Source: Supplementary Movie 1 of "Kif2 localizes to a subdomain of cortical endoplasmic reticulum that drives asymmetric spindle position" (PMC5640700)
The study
The authors use early embryos of the transparent European ascidian Phallusia mammillata to study how the cell cortex influences microtubules and the position of the mitotic spindle during early divisions.

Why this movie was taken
It accompanies the introduction of this species as a system for live-cell imaging. It shows one live embryo in a single greyscale transmitted-light panel, with relief-like shading; no fluorescent marker or colour is visible and no treatment is indicated. The label in the frames reads "8-16 Cell Stage". The printed clock runs from 00:00 to 29:45, read here as minutes:seconds; with 358 frames this works out to about 5 s per frame. Live imaging in the paper was done at 18-19 °C, on eggs with the chorion removed. No scale bar is visible in the frames seen. The full legend was not available, so the orientation of the embryo and the identity of individual cells are unsure.

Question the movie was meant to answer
What can be seen inside and between the cells of a living embryo in transmitted light over this period, and how do the cells change?

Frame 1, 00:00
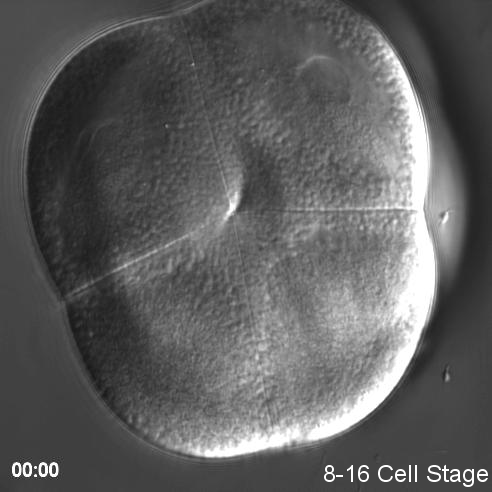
This is an eight-cell ascidian embryo about to make sixteen cells. Four blastomeres share this plane, and the other four probably lie above or below it. Each carries a nucleus, centrosomes and microtubules in cytoplasm packed with yolk granules and mitochondria, enclosed by an actin-rich cortex. There is no label, so contrast comes from refractive differences: granules give texture, while nuclei, asters and spindles are seen mainly as smoother regions that exclude them. In ascidians generally, early cleavages follow a fixed pattern, and cortex and cell shape help orient the spindle. This untreated embryo lets us watch nuclei, spindles, furrows and cell contacts through one division round.

At present the cells seem to be in interphase or just entering mitosis. One blastomere has a rounded, granule-free nucleus with a distinct edge, so its envelope is probably intact; a fainter arc in its neighbour may be another nucleus. No cell shows a cleavage furrow. The blastomeres press together along thin, nearly straight borders meeting near the embryo's centre, with shallow notches where some borders reach the surface, as expected of adhering cells. The pair away from the clear nucleus has finer-grained cytoplasm, possibly mitochondria-rich myoplasm, which would make them posterior, but focal depth could also explain this.

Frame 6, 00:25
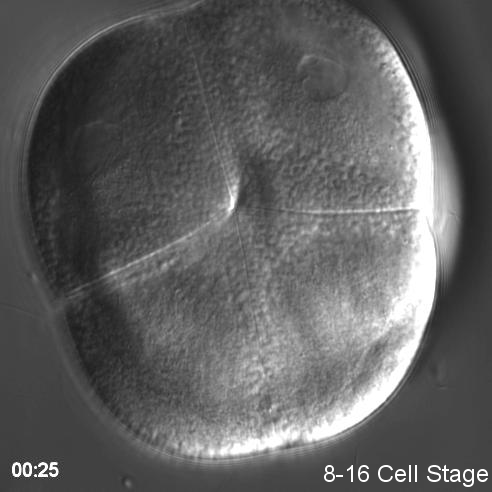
The blastomeres have not visibly advanced through the cell cycle in these 25 seconds: no furrow has started, and the contacts between cells hold their positions. The plane of focus shifts just before 00:25, so the sharper or softer borders and granules are not cell movements.

The new plane does show the clear nucleus better. Its edge can now be followed almost all the way round, with granules kept outside, which strengthens the case that the envelope is intact and this cell has not passed nuclear envelope breakdown. The faint arc in the adjoining blastomere also persists, so it is more likely a real nuclear edge, though still incomplete.

The opposite pair keeps its finer-grained cytoplasm through the focal change, which weakens focal depth as the explanation. In one of them, coarser granules still border this fine domain near the cell contacts. That could reflect mitochondria-rich myoplasm, or an aster excluding yolk; without a label, the two cannot be separated.

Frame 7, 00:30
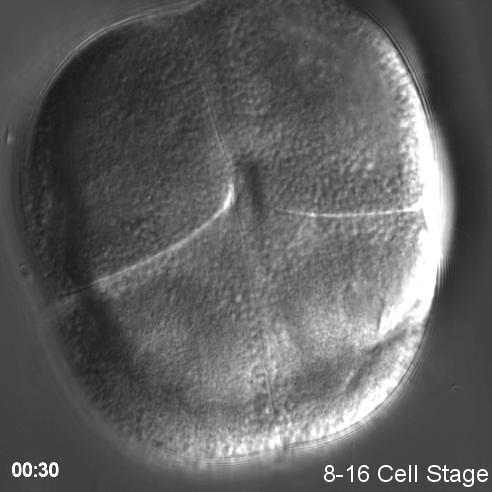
The embryo has probably not changed state in these five seconds; the optical section has moved to another depth, since granules, borders and outline all change together. The clear nucleus and its neighbour's faint arc vanish at once, which should not be read as nuclear envelope breakdown: no spindle or enlarged clear zone replaces them, and no furrow has formed.

The new depth shows more of how the blastomeres pack. Their contacts are sloping, curved sheets: one lateral border now bends where it nears the centre, and the opposite one fades before reaching it. The shaded strip between them may be a tilted contact or a small intercellular space. The border between the two finer-grained cells can now be traced almost to the surface, confirming them as separate blastomeres. In one of them, a sharp edge emerges near the outer cortex, with a smooth, granule-poor patch just inside it. The patch is probably that cell's nucleus lying close to the cortex, although the edge itself could be an overlap with a cell of the other tier. Both cells keep their fine-grained domains, further supporting a real cytoplasmic difference.

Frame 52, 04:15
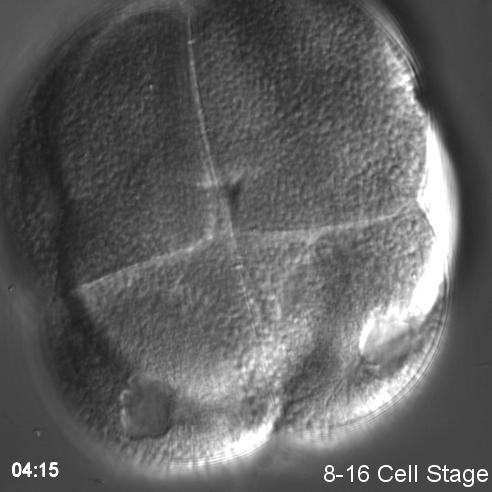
The two finer-grained blastomeres appear to be polarised before mitosis, with their nuclei displaced toward the outer cortex. A clear nucleus resolves in each within about half a minute. Both then lie progressively farther out until about 03:00, one of them by most of a nuclear diameter, and afterwards hold their places; the other ends elongated beside the surface. Both keep distinct edges, so their envelopes are probably intact. Granules and borders change texture steadily through this interval, so a drifting focal depth may contribute to the nuclei's shapes and apparent shifts.

Fine striations fan from one nucleus toward the cortex near the shared border, and a smoother band runs toward that border from the other. These are probably microtubule arrays. In ascidian posterior-vegetal cells, the centrosome-attracting body, a cortical structure beside the posterior midline, draws in one spindle pole to prepare unequal division. This symmetry supports that identity, without proving it.

The notch between the pair deepens into a cleft as their surfaces bulge, which could mean higher cortical tension, loosened contact or simply a deeper section. It follows an existing boundary, so it is not a cleavage furrow.

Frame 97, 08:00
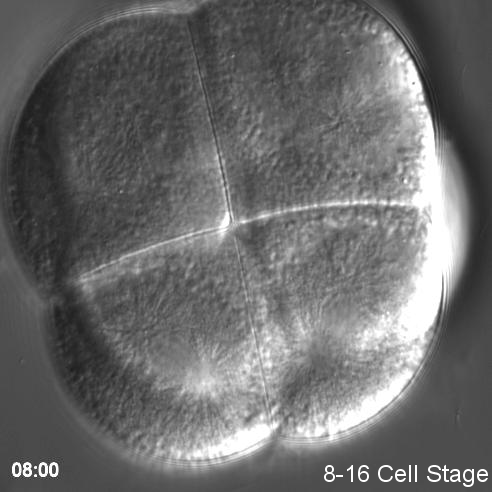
The two finer-grained cells have entered mitosis together. Both nuclei still have crisp edges at 06:45; by 07:20 those edges are gone, leaving hazy, granule-poor patches. The borders and asters stay in focus across this step, so this is very probably nuclear envelope breakdown, unlike the disappearance near 05:30, when focus drifted. The near-simultaneous loss fits a shared cell-cycle clock driving Cdk1 activation in both cells.

An aster beside each nucleus, on the side facing the shared border, grows more distinct through breakdown, its microtubules aligning granules into radial streaks. Fainter streaks on the far side probably mark the second pole, so a bipolar spindle is likely assembling between them. The mirror-image bias toward the midline strengthens the case for posterior cells with a centrosome-attracting body, although that structure is not itself resolved.

Before breakdown both nuclei lay farther from the outer cortex than at 04:15, so the earlier outward displacement was not lasting, or partly reflected depth. A faint radial array in one coarser-grained cell suggests it too is preparing to divide. No furrow has formed.

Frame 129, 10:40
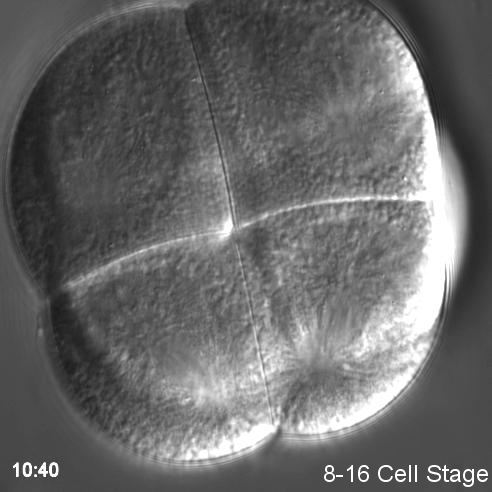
The two finer-grained cells are in prometaphase or metaphase: a spindle is taking shape in each while its pole near the shared border edges toward the outer cortex. In the cell with the clearer aster, rays sharpen by about 08:55, and those facing the interior gradually lengthen into nearly parallel tracks, probably spindle fibres. Shorter astral rays fan around the same pole, and by 10:40 some curve along the outer side. Both aster centres shift slightly outward, toward the cleft end of their cells, while the cleft itself stays put. A centrosome-attracting body could draw them, by cortical pulling or by shortening of the microtubules that reach it, although slight focal drift may contribute, and the partner's aster looks softer by the end. In other ascidian embryos, removing the precursor of this body makes the posterior spindles more centred (PMC5319837).

No separating chromosomes or furrow can be seen, and the second pole is not yet clear. Their contacts with the coarser-grained cells bow slightly more toward those neighbours, perhaps through mitotic rounding and raised cortical tension. One coarser-grained cell keeps a faint radial array beside a smoother zone, but its mitotic stage remains unclear.

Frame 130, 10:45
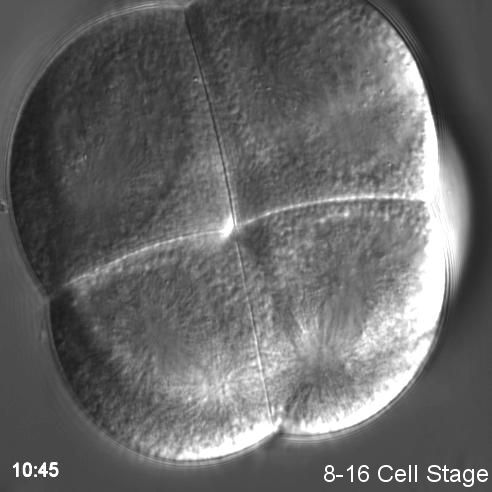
The mitotic cells have probably not advanced in these five seconds. The optical section has moved, since granules and asters change together in all four cells, but the new depth shows more of the mitotic apparatus.

In the finer-grained cell with the clearer aster, the long tracks now bound a smooth, tapering, granule-poor body that widens from the pole toward the interior. This looks like part of a spindle, which strengthens the reading of those tracks as spindle fibres. Shorter rays fan from the same pole toward the shared border and outer cortex, as expected of astral microtubules. Its partner has a smoother zone on the inner side of its aster, so the two spindles probably tilt as mirror images, each with one pole toward the cleft. This fits preparation for unequal division.

The coarser-grained cells also show smooth zones with faint streaks, probably mitotic arrays, though their stage is unclear. No chromosome plate or furrow is visible.

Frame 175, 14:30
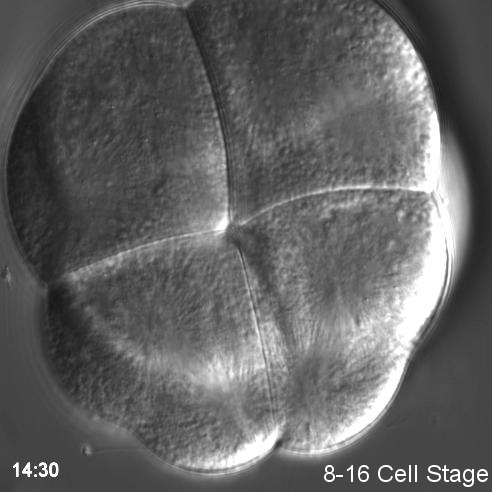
The two finer-grained cells have left metaphase and begun unequal cytokinesis. In the cell with the clearer array, a second radial centre emerges on the interior side by 11:20, with fibres bridging the two, confirming a bipolar spindle whose other pole lies near the cleft. Both centres then broaden into granule-poor zones, as expected of anaphase asters, but chromosomes remain unresolved, so anaphase onset cannot be timed.

The outer flank of each cell flattens slightly around 13:50 and is clearly indented by 14:30, about seven minutes after nuclear envelope breakdown. Spindle and astral signals probably activate RhoA there, driving actomyosin contraction. The furrows align with the fibre-filled region between poles and mark off a smaller cleft-side portion in both cells. This strongly supports posterior identity and off-centre spindle positioning by the centrosome-attracting body, still unseen itself.

The coarser-grained cells show no furrow, so they probably lag or divide obliquely to this plane; their shared border now bows, through changing tension or focal depth.

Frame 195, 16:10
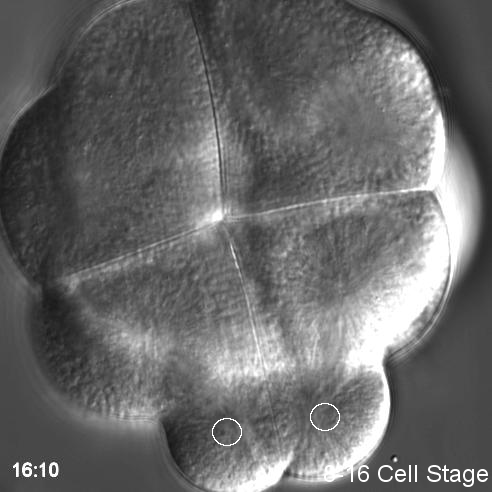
The two posterior cells are pinching off small daughters beside the midline. The shallow flank indentations become sharp notches by about 15:20 and keep deepening as both small portions round up, consistent with an actomyosin ring cutting inward from the free surface. No membrane yet crosses either cell, so cytokinesis is incomplete. Fibres still span the furrow plane, and in the clearer cell rays from the small daughter's aster reach its cortex, as expected in late anaphase or telophase. The authors' added circles, one per small daughter, most likely just point out these two cells, because the one in the clearer cell lies beside the aster centre rather than on it and no nuclear edge is visible in either.

The coarser-grained cells are now following. One flattens and then notches on its outer flank by 15:35–16:10, probably its own furrow starting about a minute or more later; its partner's radial array has a clearer granule-poor centre. The borders between the two pairs straighten, losing their earlier bow, probably as tension shifts when the posterior cells leave mitosis, though focus may contribute.

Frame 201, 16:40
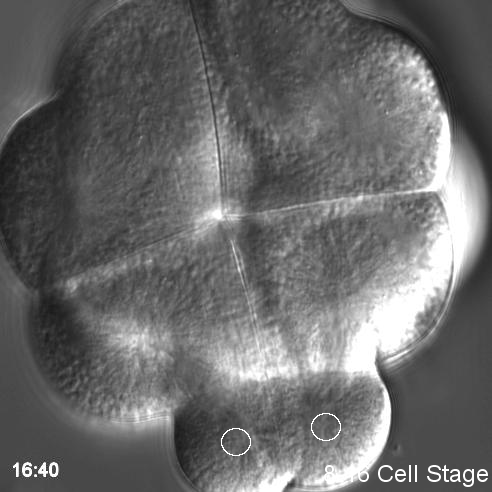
The posterior cells are pushing on with unequal cytokinesis. Their flank notches keep cutting inward at a fairly even pace, narrowing the combined neck by about a tenth in 30 s, as expected of a contracting actomyosin ring. In the clearer cell, fibres crossing the furrow plane look more tightly gathered, perhaps because the ring is compacting the spindle midzone. The straight step across the neck could be a cytoplasmic boundary or ingressing membrane, so separation is not established.

The small daughters are pushed a little farther out from the furrow as they round, and the circles labelling them are moved along with the cells. This shift therefore says nothing about the spindle poles, which cannot be followed separately here.

Both coarser-grained cells now seem to be furrowing: one notch sharpens, and its partner's outer surface dips more clearly, putting them slightly behind the posterior pair.

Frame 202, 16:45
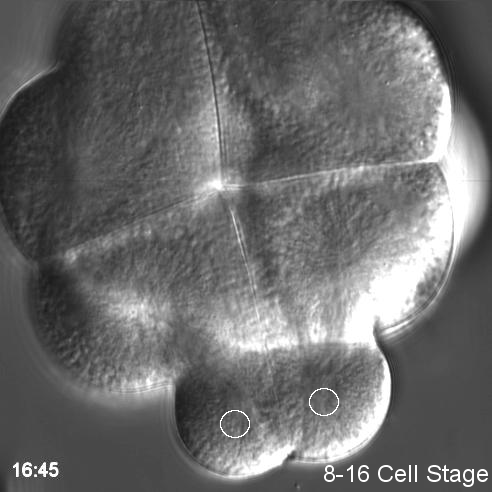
The posterior cells are still partway through unequal cytokinesis, and five seconds brings no clear new step. The whole embryo has been shifted in the field, with borders, notches and granules all moving together, so this is not cell movement. Once that is allowed for, the flank notches and the fibres crossing the furrow plane hold their places, and any further narrowing of the neck is too small to trust.

The reframing does bring the free ends of both small daughters into view. Each has a smoothly rounded outer surface, as expected under cortical tension, and a short cleft separates them at the midline. Faint lines continue the parent cells' border toward that cleft, so the small daughters probably remain in contact there.

The labelling circles are carried over by unequal amounts, so they identify the two cells but locate nothing inside them.

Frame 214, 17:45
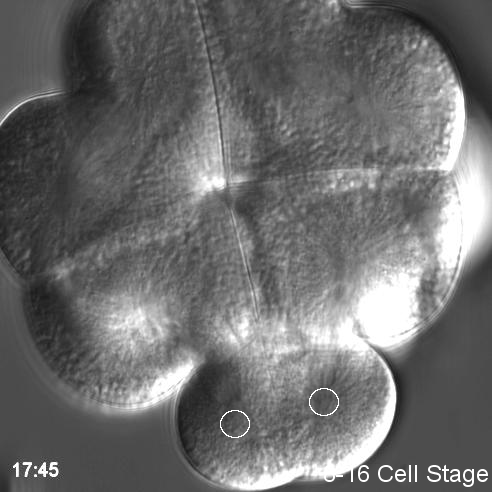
The posterior cells are driving their unequal cytokinesis deeper. Both flank notches cut inward throughout this minute, narrowing the combined neck by roughly a quarter, while the large daughters bulge over them, as expected when actomyosin rings constrict and the cortex on either side rounds up. The step across the neck softens rather than sharpening into a membrane, so abscission is still not established.

The two small daughters meanwhile press together: the midline cleft between their free ends shallows until they share an almost continuous oval outline. Their contact is probably spreading by adhesion, or by compression from the closing furrows, though a slight focal change could exaggerate this.

In one small daughter, a smooth lens-shaped patch emerges by about 17:35 between the furrow and the aster. That is where a telophase nucleus should re-form behind the spindle pole, so this is probably its start, although its edge is still soft. In the clearer small daughter rays converge near its circle, but no such patch shows. Large asters persist in the large daughters; the softer one now shows rays around a distinct centre.

Both coarser-grained cells are clearly cleaving, with one notch deeper and the other's now in view.

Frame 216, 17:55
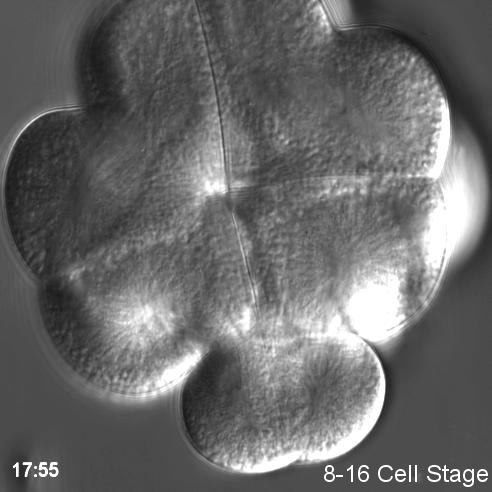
The posterior cells are still in unequal cytokinesis, with no new furrow stage reached in these ten seconds. The embryo looks smaller because the view has widened at 17:50. Once that is allowed for, the flank notches, neck and small daughters keep nearly the same proportions, so any further ring contraction is too small to measure, and no membrane resolves across the neck.

In one small daughter, the smooth lens between the furrow and the aster now has a distinct end facing the aster, which strengthens the reading of a nucleus re-forming in telophase. In the clearer small daughter, a granule-poor centre with microtubule-aligned rays fans toward the furrow and cortex; this is its spindle-pole aster, and no nuclear edge is visible beside it yet. The small daughters keep a slight notch between their free ends, so they remain distinct despite pressing together.

Both coarser-grained cells' furrow notches are now fully in view, but neither has measurably deepened. The out-of-focus bulge at the embryo's flank is probably a blastomere of the other tier.

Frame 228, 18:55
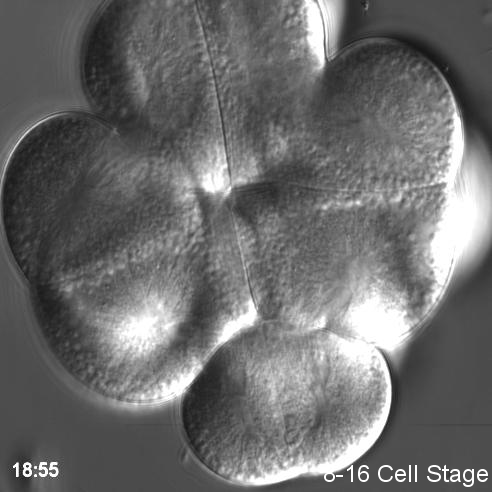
The posterior cells are close to completing unequal cytokinesis. In the cell with the softer aster, the furrow sweeps inward until the large daughter's new edge almost meets the old midline border. In its partner, a fine line appears by about 18:25, lengthens from the flank and joins a curved boundary by 18:55. The earlier soft step is thus being replaced by membrane, though abscission cannot be judged. The small daughters round into a shared oval with only a slight midline notch, as their cortex contracts while they stay adherent.

The re-forming nucleus in one small daughter persists as a smooth lens on the furrow side of its aster. Rays in the clearer small daughter now converge on a streak rather than a point, perhaps because its centrosomes have duplicated and are separating. A small cluster of lobed outlines emerges by 18:45 near the midline, toward the free end. It lies on the far side of the asters from the nucleus, so it is probably vesicles or cortical material brought into focus, not chromosomes.

Both coarser-grained cells deepen their furrows steadily, clearly trailing the posterior pair. A smooth strip opens beside the midline near the embryo's centre, probably a tilted contact or a small intercellular space.

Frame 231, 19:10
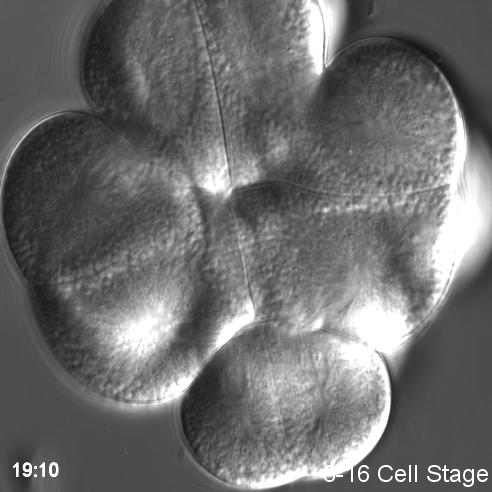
The coarser-grained cells are now carrying the division, their actomyosin furrows still cutting inward while the posterior pair finishes. In one, the furrow tip moves visibly further into the cytoplasm within 15 s; in its partner the notch advances only slightly. In that partner, the outer half keeps a granule-poor aster centre with rays toward the cortex. Its border with the large posterior daughter bows progressively toward that daughter, probably because the forming cell is rounding up under cortical tension as its furrow tightens, although the posterior cell softening after mitosis could also contribute.

Between the two small posterior daughters, a faint midline boundary becomes easier to follow, supporting two distinct, adherent cells. One of them keeps the smooth lens that is probably its re-forming nucleus. In the clearer one the streak where rays converge persists, and fine lines on its furrow side hint at a matching nucleus, though no closed edge can be followed. The lobed outlines near the midline fade within about ten seconds, as material passing through focus would.

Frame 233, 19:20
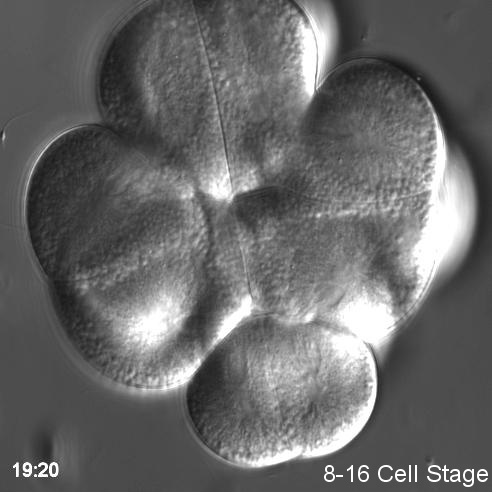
The dividing cells have not visibly moved on in these ten seconds. The embryo looks smaller at 19:20 because the view has widened. Once that is allowed for, the small posterior daughters keep the same size relative to the whole, and neither coarser-grained cell's furrow has measurably deepened. Ring contraction over so short a time is probably just too small to detect.

The wider view does uncover the free end of the small daughters. A shallow notch remains there, so the two cells still bulge separately while adhering along the midline. Rays still converge on the streak in the clearer one, and the other keeps its lens-shaped, re-forming nucleus. A small smooth lens with one dark edge also lies on the furrow side of the aster in one large daughter, probably a sister nucleus at the same telophase step.

Both large posterior daughters keep rays around a smooth centre, so their asters outlast most of furrow ingression. In each, coarse granules lie in a row near the contact with the coarser-grained cell, with finer cytoplasm on the aster side. That mirror-image sorting could mean asters hold yolk at their margins, or that myoplasm begins there.

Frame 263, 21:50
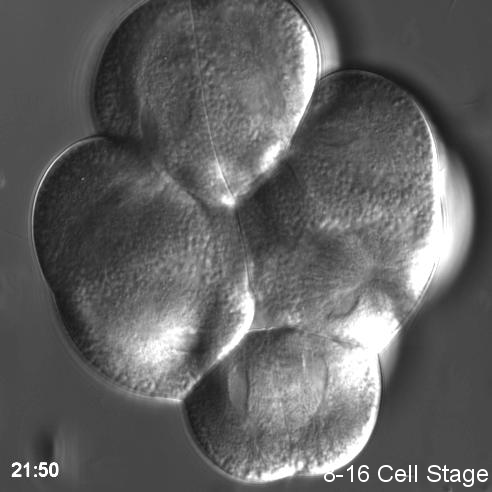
The posterior daughters are enlarging their rebuilt nuclei and returning to interphase, about 12 minutes after envelope breakdown. In one small daughter the lens-shaped nucleus gains a crisp edge all round by 19:45; in the other a matching body becomes clear by about 20:10. Both lie on the furrow side of their asters and grow, elongated parallel to the shared midline. Envelopes are probably sealed around decondensing chromosomes and importing protein. In one large daughter the lens on the furrow side of the persisting aster likewise fills out into a clear nucleus, as expected in telophase.

The coarser-grained cells' furrows run inward until the inner daughters taper to the embryo's centre, so ingression looks nearly complete. An arc and a smooth patch in their daughters may be nuclei.

The small daughters flatten against one large daughter as their contact lengthens outward, consistent with relaxing cortices and spreading adhesion. The smooth central strip narrows away, perhaps a closing gap or tilted contact, though focus may contribute.

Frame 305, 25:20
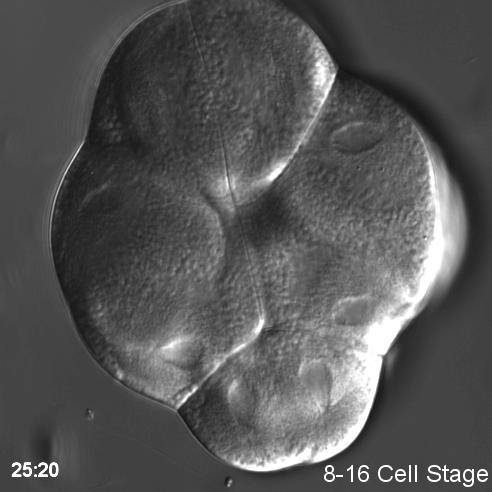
The embryo has largely settled into interphase: nuclei are swelling, asters are fading and the new daughters are spreading their contacts. In one outer daughter of the coarser-grained pair, a faint slit becomes a crisp-edged oval nucleus, consistent with a sealed envelope importing protein, though some sharpening may be focus. This supports my earlier guess about that cell's nucleus; its counterpart across the midline still shows only an arc. Both large posterior daughters now have clear nuclei, and the distinct rays in one have gone, as expected when astral microtubules disassemble. The small daughters' nuclei have broadened and taper at one end, perhaps toward their centrosomes.

From about 23:00, the deep clefts left by the coarser-grained cells' furrows fill progressively. On the clearer side, the sister contact zips outward and reaches the surface by about 24:10, so cadherin-type adhesion is probably spreading as cortical tension drops. This is compaction, not furrow regression, because the boundary persists and lengthens. The inner daughters show no definite nuclear edge, probably for reasons of depth.

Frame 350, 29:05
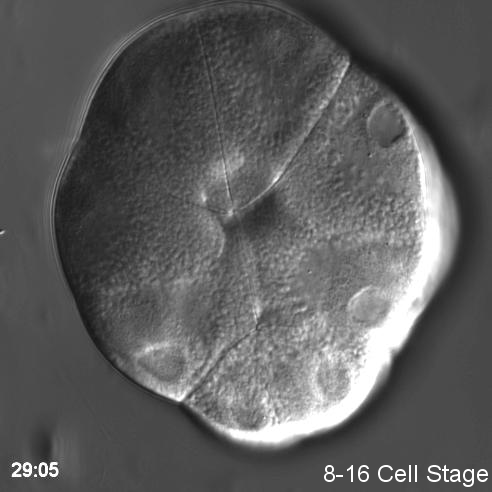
The sixteen-cell-stage embryo is compacting in interphase. The small posterior daughters sink from a protruding lobe into a low cap against their large sisters, mostly by about 27:50. Their flank notch and the clefts around the coarser-grained daughters become shallower, smoothing the embryo's outline. Falling cortical tension and spreading adhesion could drive both, continuing the earlier zipping of contacts; in another ascidian study, cell stiffness also drops after division (PMC7966737). The central space persists, so contacts are not sealing everywhere.

Nuclei are also rounding. The oval nucleus in one outer coarser-grained daughter becomes almost spherical by 27:50, then settles beside the free cortex, perhaps drawn by microtubules. From about 28:00 a faint rounded patch also shows in one inner coarser-grained daughter, probably its nucleus. Both large posterior daughters' nuclei fill out, consistent with continued protein import and membrane growth. In the clearer small daughter, the teardrop nucleus loses its point between 26:35 and 27:50, so any centrosomal pull was transient; its partner's edge blurs, and a dark body near the surface may be that nucleus, shifted or refocused. No envelope breakdown or new furrow is evident.

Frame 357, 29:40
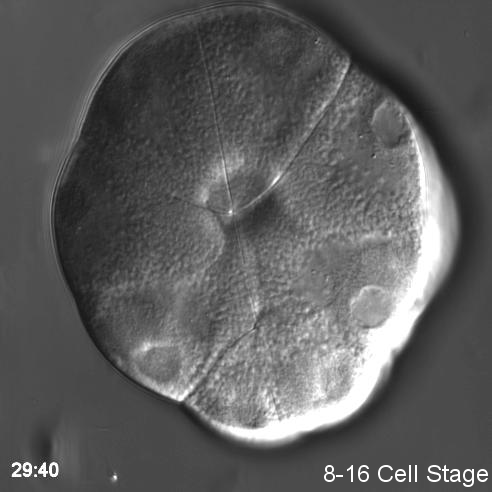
The embryo stays in interphase, and the large posterior daughters' nuclei are still rounding up. In one, a flattened nucleus becomes almost circular over these 35 seconds as its lower edge fills in; in its mirror-image partner, the tapered side facing the small daughters becomes blunter. Continued protein import and envelope growth probably inflate both, although slight focal drift may reveal a wider section of each nucleus.

In the clearer small daughter the nuclear edge blurs progressively. I would not read this as envelope breakdown: the midline contacts between both the large and the small sisters sharpen at the same time, so focus has probably shifted, and no aster or spindle appears. The nucleus in the outer coarser-grained daughter now looks slightly elongated along the cortex, so its near-spherical shape was not lasting, or depends on depth.

The embryo's outline and central space barely change, so most of the visible compaction has finished or slowed below what this interval can show.

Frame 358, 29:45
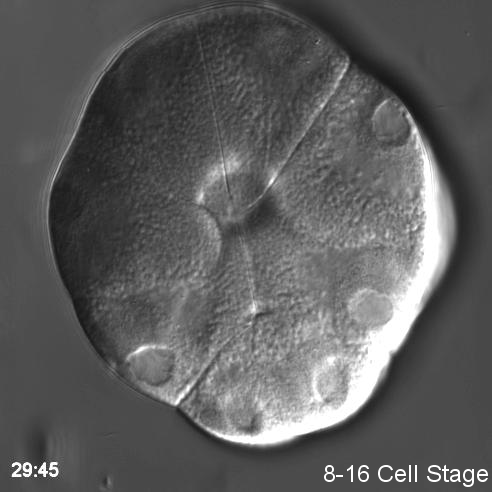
The sixteen-cell-stage embryo ends the movie in interphase. Its cells have probably not changed state in these five seconds, because nuclei, contacts and granules all alter together as the optical section moves. The new depth confirms that the clearer small posterior daughter still has its nucleus: the edge that had blurred is back as a distinct curve, so the blurring was focus rather than envelope breakdown. Its partner shows a smooth, rounded patch beside the dark body near the surface, probably the nucleus I suspected there.

One large posterior daughter's nucleus is now crisp and nearly round, while its counterpart's edge softens slightly. Since depth alone can do this, the rounding I credited to envelope growth at 29:40 may be partly optical.

The central space persists but its bordering contacts no longer converge on one point, which fits curved sheets around a small cavity. With several nuclei re-formed, and no spindle or new furrow visible, the cells look to be between divisions.

